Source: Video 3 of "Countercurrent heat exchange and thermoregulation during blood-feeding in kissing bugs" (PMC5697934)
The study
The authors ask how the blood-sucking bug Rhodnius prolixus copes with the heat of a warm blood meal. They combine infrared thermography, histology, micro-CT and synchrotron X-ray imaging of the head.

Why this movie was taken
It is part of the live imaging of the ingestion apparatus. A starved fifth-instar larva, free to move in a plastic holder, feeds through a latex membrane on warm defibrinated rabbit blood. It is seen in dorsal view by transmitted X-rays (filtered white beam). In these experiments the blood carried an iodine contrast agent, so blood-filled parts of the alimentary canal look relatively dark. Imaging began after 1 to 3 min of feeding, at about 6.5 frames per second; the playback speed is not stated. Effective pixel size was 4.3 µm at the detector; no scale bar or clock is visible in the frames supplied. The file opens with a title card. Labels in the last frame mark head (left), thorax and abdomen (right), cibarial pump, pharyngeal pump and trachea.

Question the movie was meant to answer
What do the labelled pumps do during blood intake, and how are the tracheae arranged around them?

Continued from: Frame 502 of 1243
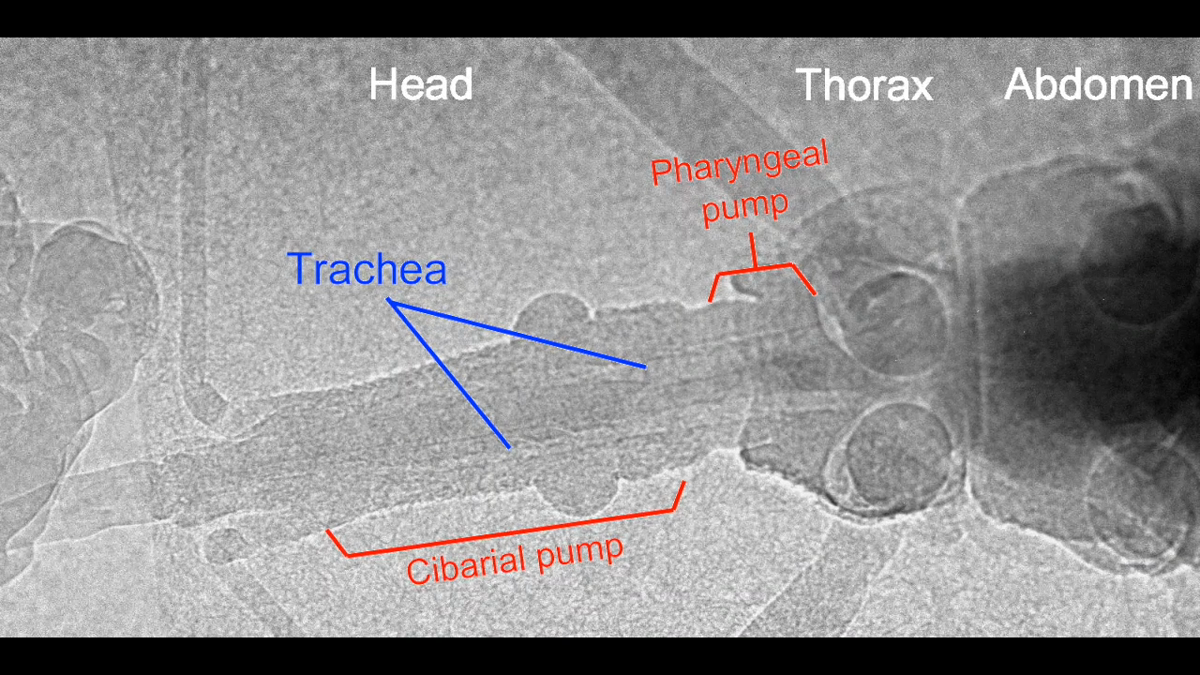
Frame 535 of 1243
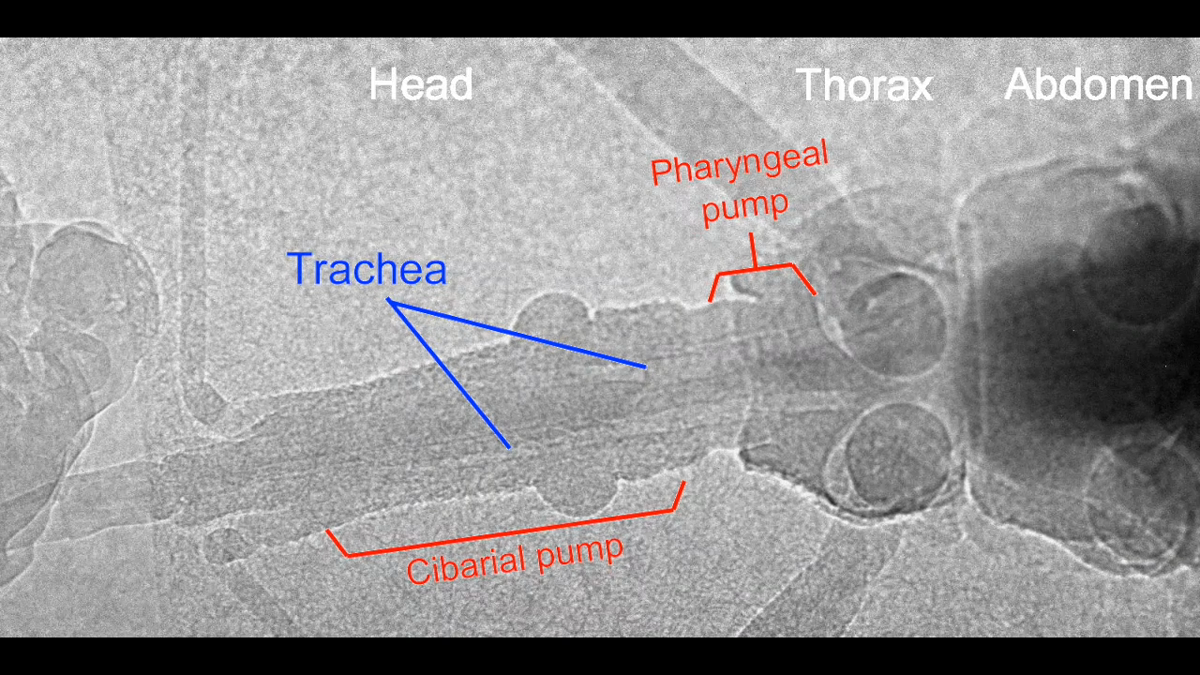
The larva's anterior midgut begins another contraction at its neck end. The leading zone between the first leg bases pales through the interval, and the dense core behind it is left with a sharp front edge, still close behind those bases. The core itself has not yet receded. Earlier contractions started in the same way about 3 to 4 s apart, so this is probably the next one in a rhythm and not a loss of blood from one flank.

The cibarial pump keeps cycling, with one to two fillings in seven images, and the canal leading to the pharyngeal pump is mostly pale when the cibarium is full. This supports alternating filling. The wider pharyngeal band stays thin throughout, fitting earlier thinning at the start of a gut contraction. Slight darkening around the rostrum extends beyond the body, so it reflects uneven beam brightness and not blood entering the stylets.

The tracheae remain open beside the canal.

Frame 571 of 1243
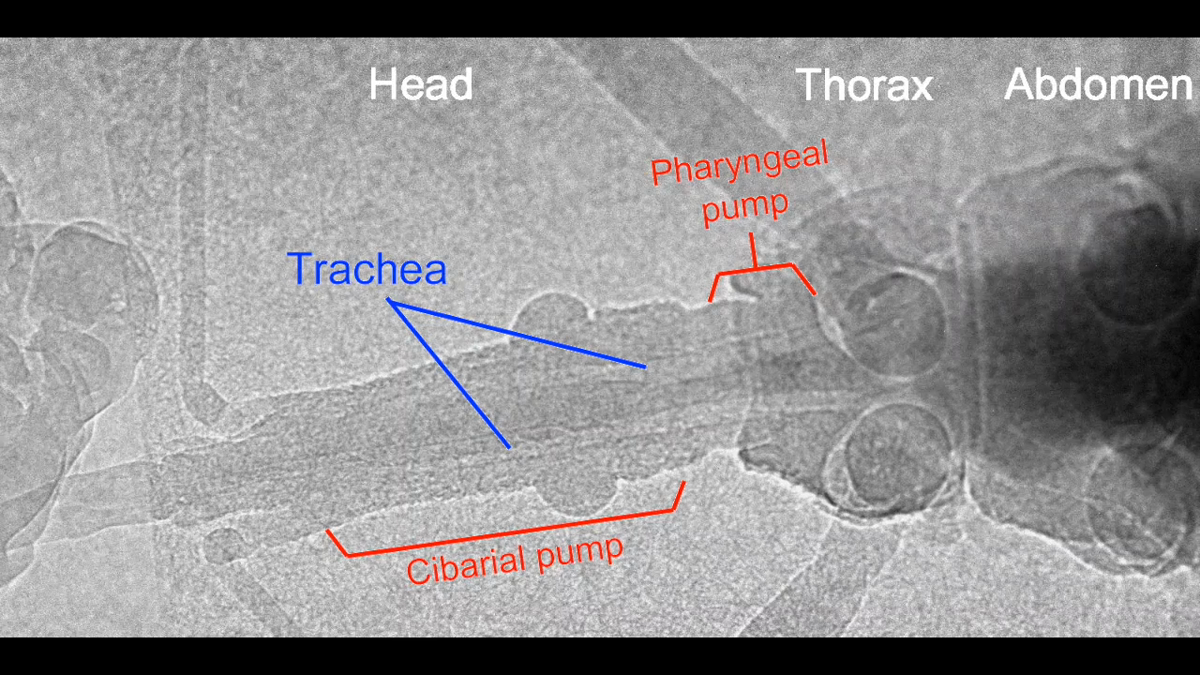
The larva's anterior midgut passes a contraction backward, and its order can now be followed. The leading zone near the neck is pale first; then one flank pales, the other follows about half a second later, and finally the dense core recedes toward the abdomen with a rounded edge. Meanwhile the leading zone has already refilled, giving the greyer area between the core and the neck. The leg bases hold still, so a contraction moving along the gut wall explains this best. It takes a little over a second to pass through the visible part, and it follows the previous one by roughly 4 s, as a peristaltic rhythm would. This backward movement gives no measure of net intake.

The pharyngeal band thickens as the leading zone refills, which again suggests that blood collects there once the front of the gut relaxes. The cibarial midline completes about two cycles in eight images, tending to be pale when the canal behind it is dense.

The tracheae remain open beside the pumps.

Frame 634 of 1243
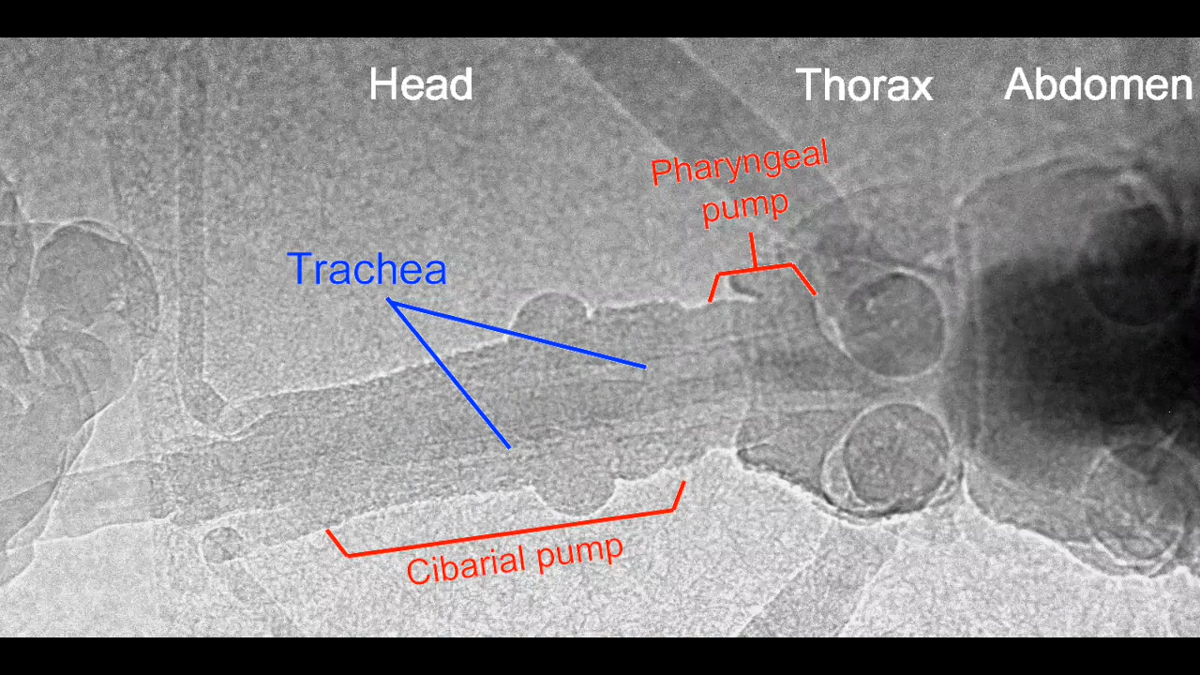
The larva's anterior midgut refills behind the contraction just described. The dense core spreads forward until it again lies close behind the first leg bases. Near the end the leading zone between those bases pales and the core's edge sharpens, so the next contraction is probably starting. The leg bases and thorax outline hold still, which points to the gut wall. Blood thus returns to the front and is then moved on again; other work describes complete waves in this bug's anterior midgut running from front to back, becoming more frequent after a meal (PMC4405368). That supports transport along the gut, with mixing as a likely side effect.

The pharyngeal band is dense at first and thins as the core fills, then stays thin. The cibarial midline completes three to four cycles in 14 images, and the canal leading to the pharyngeal pump is on the whole denser when the cibarium is pale. Intake therefore continues through both phases of the gut's movement.

The tracheae stay open as the gut front returns.

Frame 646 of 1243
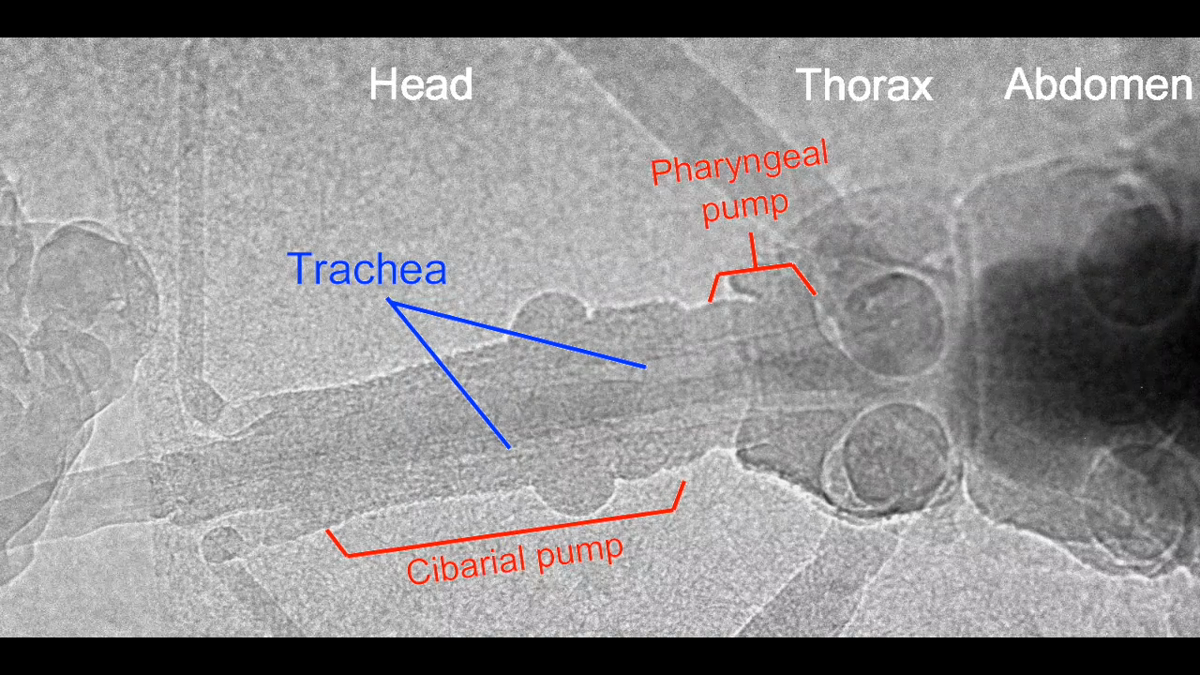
The larva's cibarial pump refills. Within two successive images the canal goes from pale to dense along the midline between the tracheae, while the head outline, antennal bases and rostrum hold still, so internal muscles lifting the flexible pump wall are the likeliest cause. The narrow canal leading back to the pharyngeal pump changes the other way, becoming paler as the cibarium darkens. This is the alternation expected if the cibarium draws in blood while the passage behind it empties, although one refill is a small sample. The wider pharyngeal band in the neck barely changes, so it should not be taken as a sign that the two pumps fill together. Slight darkening of the rostrum is shared by the background.

The anterior midgut keeps its sharp front close behind the first leg bases while its leading zone pales a little more. The contraction at the neck end is therefore still building and has not yet moved into the core.

The tracheae stay pale and open beside the fuller canal.

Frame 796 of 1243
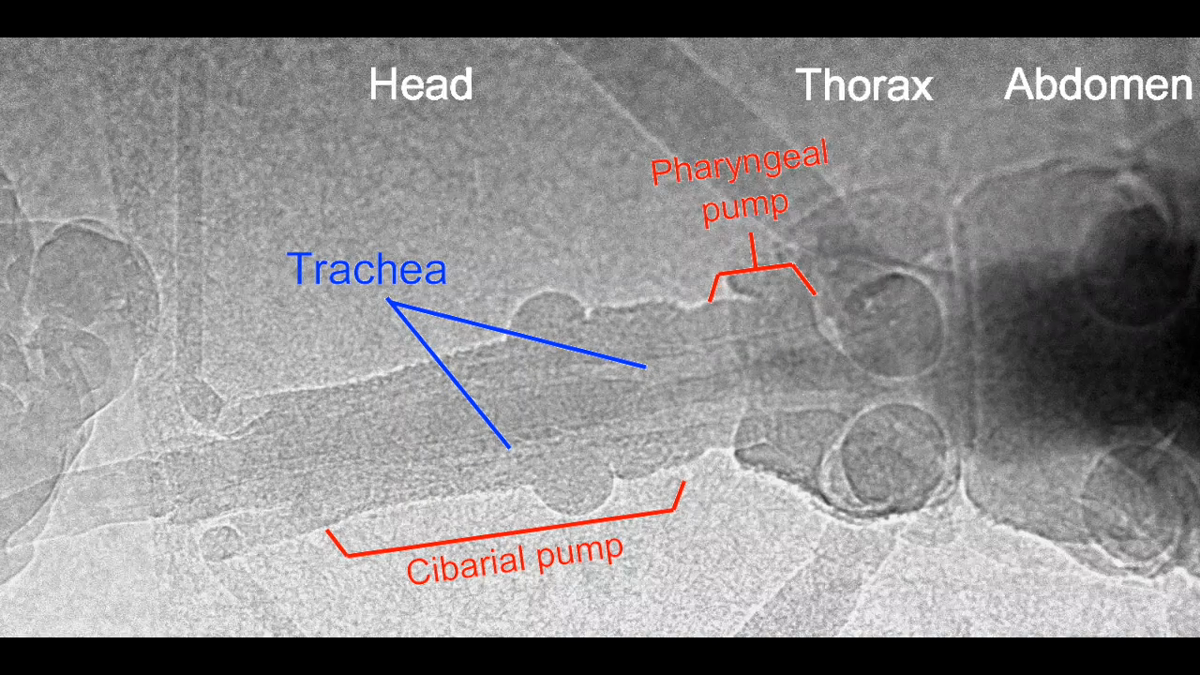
The larva's anterior midgut completes one contraction and starts another. The neck end is pale at first, the core then recedes toward the abdomen, and the front refills by about mid-interval with the dense edge again behind the first leg bases. The leading zone pales once more and a flank follows by the end. The second contraction begins about 4 s after the first, a little longer than the gaps of about 3 s early on, so the rhythm may be slowing as the gut fills; that cause is a guess. The leg bases hold still over each movement. Background brightness rises at the end, but it cannot produce the backward order.

The pharyngeal band thickens once, near the first retreat of the core, and is thin before and after. The cibarial midline cycles about eight times in 33 images, and the canal behind it is on average denser when the cibarium is pale, which supports alternating filling. The apparent rate is now about 1.7 per second, slightly below that at the start.

The tracheae stay open throughout.

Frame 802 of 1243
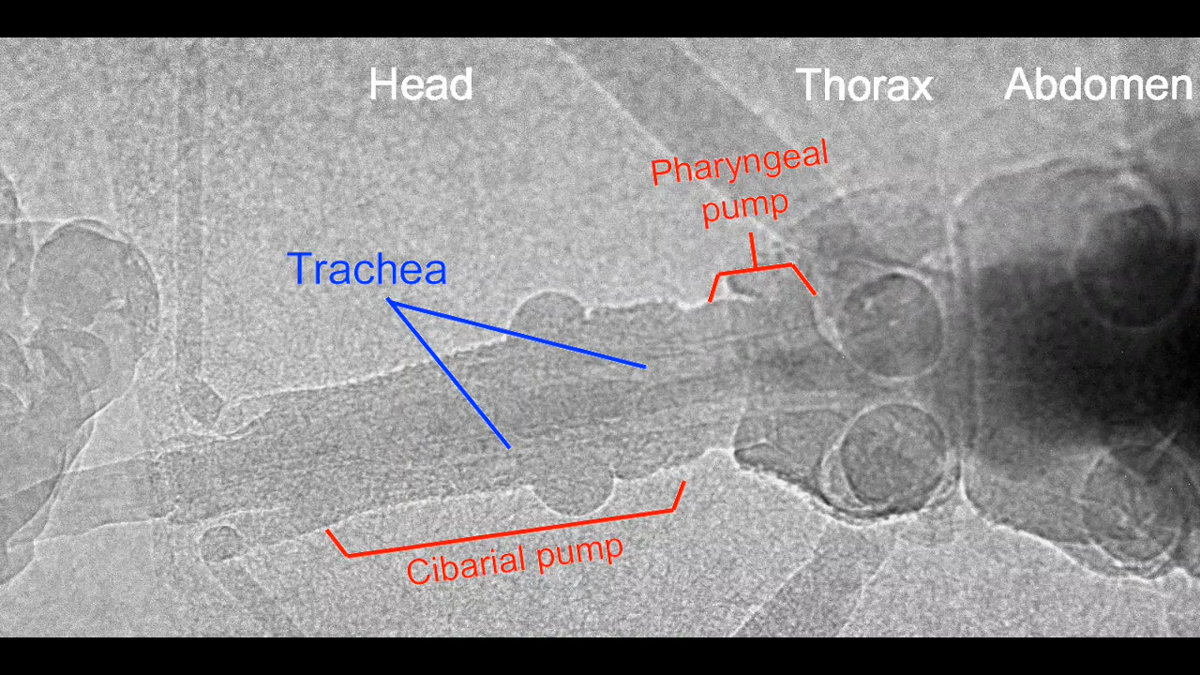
The larva's gut contraction moves on over these few frames, which contain only one new X-ray image. The leading zone near the neck is a little fuller and the core behind it is paler, so the front is refilling as the contraction passes backward. The flank that had paled is already darkening again, with its leg base still showing through. Background brightness drops sharply in the same step, and comparison within the gut is therefore safer than overall darkness.

The rostrum and front of the head look darker, but so does the space around them, so this does not show blood entering the stylets. The cibarial midline and the canal behind it both change slightly, too little over one image to read a stroke or handover. A moderate pharyngeal band persists in the neck.

The tracheae stay open beside the pump.

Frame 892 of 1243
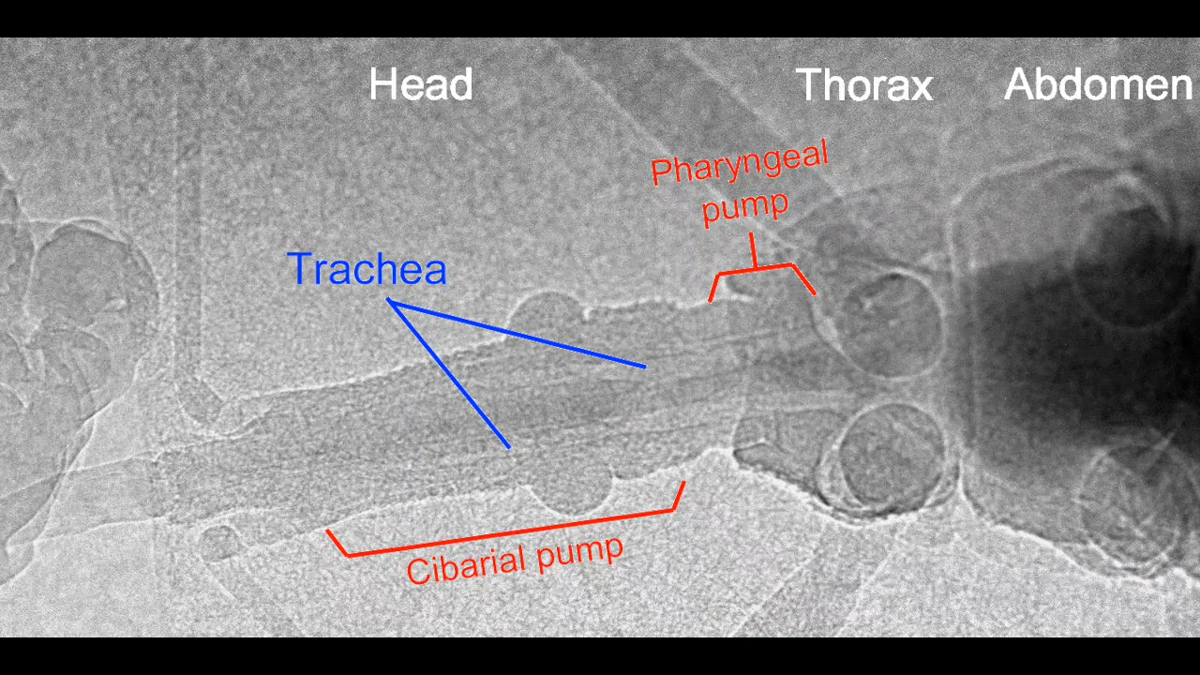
The larva's anterior midgut finishes its retreat and refills toward the neck. The core is drawn back early on, then spreads forward until a dense front lies close behind the first leg bases. Toward the end the leading zone between those bases pales again, so the front is sharp because the next contraction is gathering at the neck end. The leg bases and thorax outline hold still. Some newly swallowed blood probably joins the refilling front, but it cannot be separated from blood already there.

The pharyngeal band thickens early, when the core is furthest back, and is thinnest at the end as the leading zone pales. The cibarial midline completes about five cycles in 20 images and happens to be full at the end. The canal behind it again tends to be dense when the cibarium is pale, though less regularly here, and the end position does not count against alternation because one image cannot define a cycle.

The tracheae remain open beside the filled canal.

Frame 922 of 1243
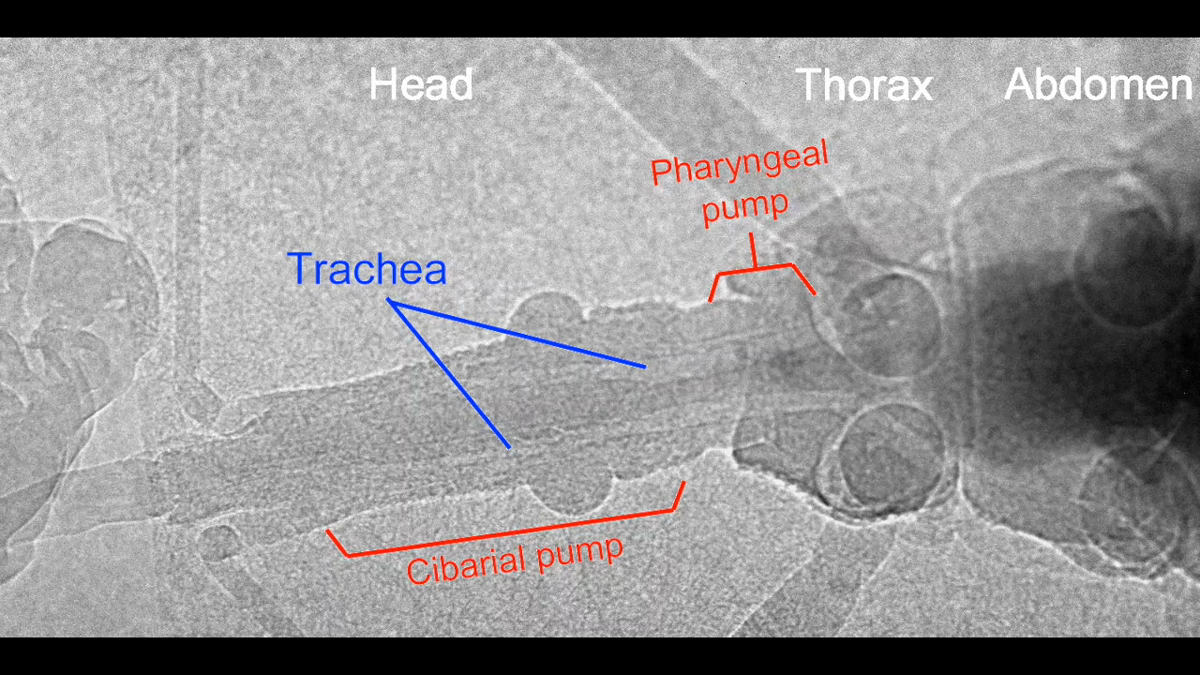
The larva's anterior midgut sends back the contraction that had gathered at its neck end. One flank pales, the other follows, and then the core recedes toward the abdomen, leaving a grey zone that tapers toward the neck between the leg bases. That zone has refilled while the core moved away, so blood is displaced backward and replaced at the front. The leg bases hold nearly still, and a contraction of the gut wall remains the likeliest cause. Background brightness changes during the interval, but it cannot shift the paling from place to place in this order. Net intake is not measured.

The pharyngeal band thickens slightly as the leading zone refills. The cibarial midline completes one to two cycles in six images, and the canal leading to the pharyngeal pump is dense mainly when the cibarium is pale, so alternating filling continues during the gut contraction.

The tracheae stay open alongside both pumps.

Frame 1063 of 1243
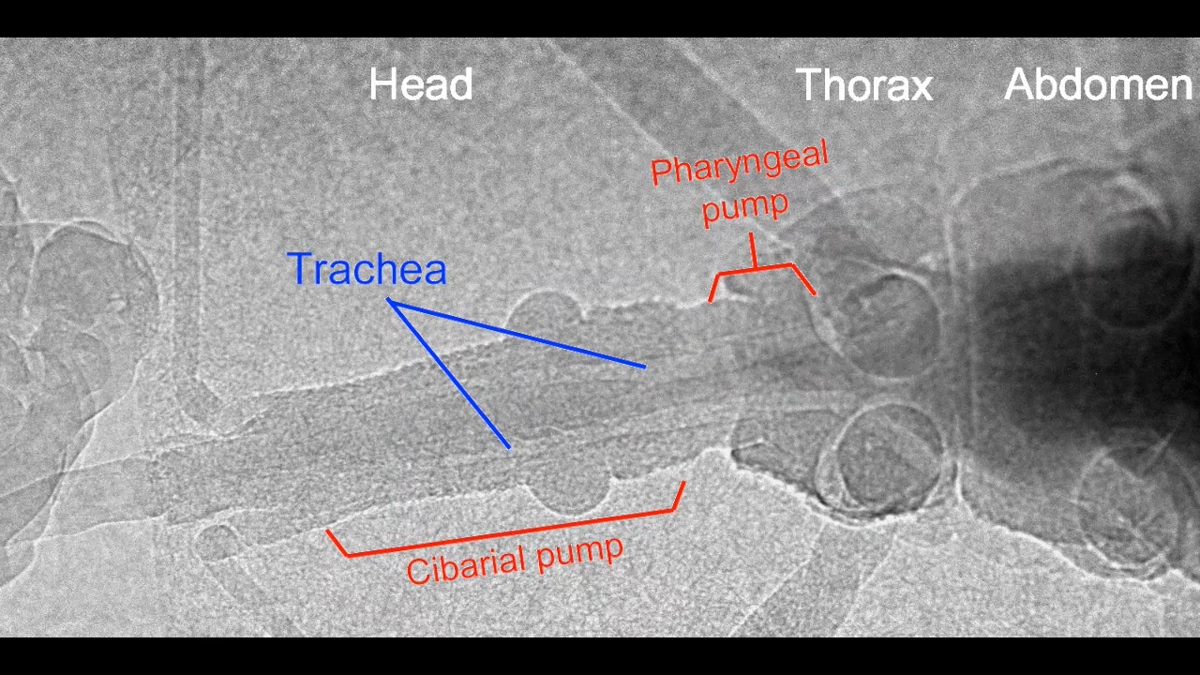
The larva's anterior midgut runs through one more complete contraction. Its core starts drawn back and refills, the leading zone between the first leg bases then pales, the flanks follow, and the core recedes again at the end with a grey, refilled zone in front. The leg bases hold still over each step. The interval between the two retreats is about 4 s, matching the preceding cycle, so this is a steady rhythm moving in one direction. Similar positions at start and end mean that the cycle has repeated; they do not show that blood merely sloshes, and blood may be accumulating further back, out of view.

The cibarial midline fills about seven to eight times in 31 images, an apparent 1.6 per second. The canal leading to the pharyngeal pump is consistently dense when the cibarium is pale, so blood is probably handed on alternately. The pharyngeal band stays comparatively thin and varies little.

The tracheae remain open beside both pumps.

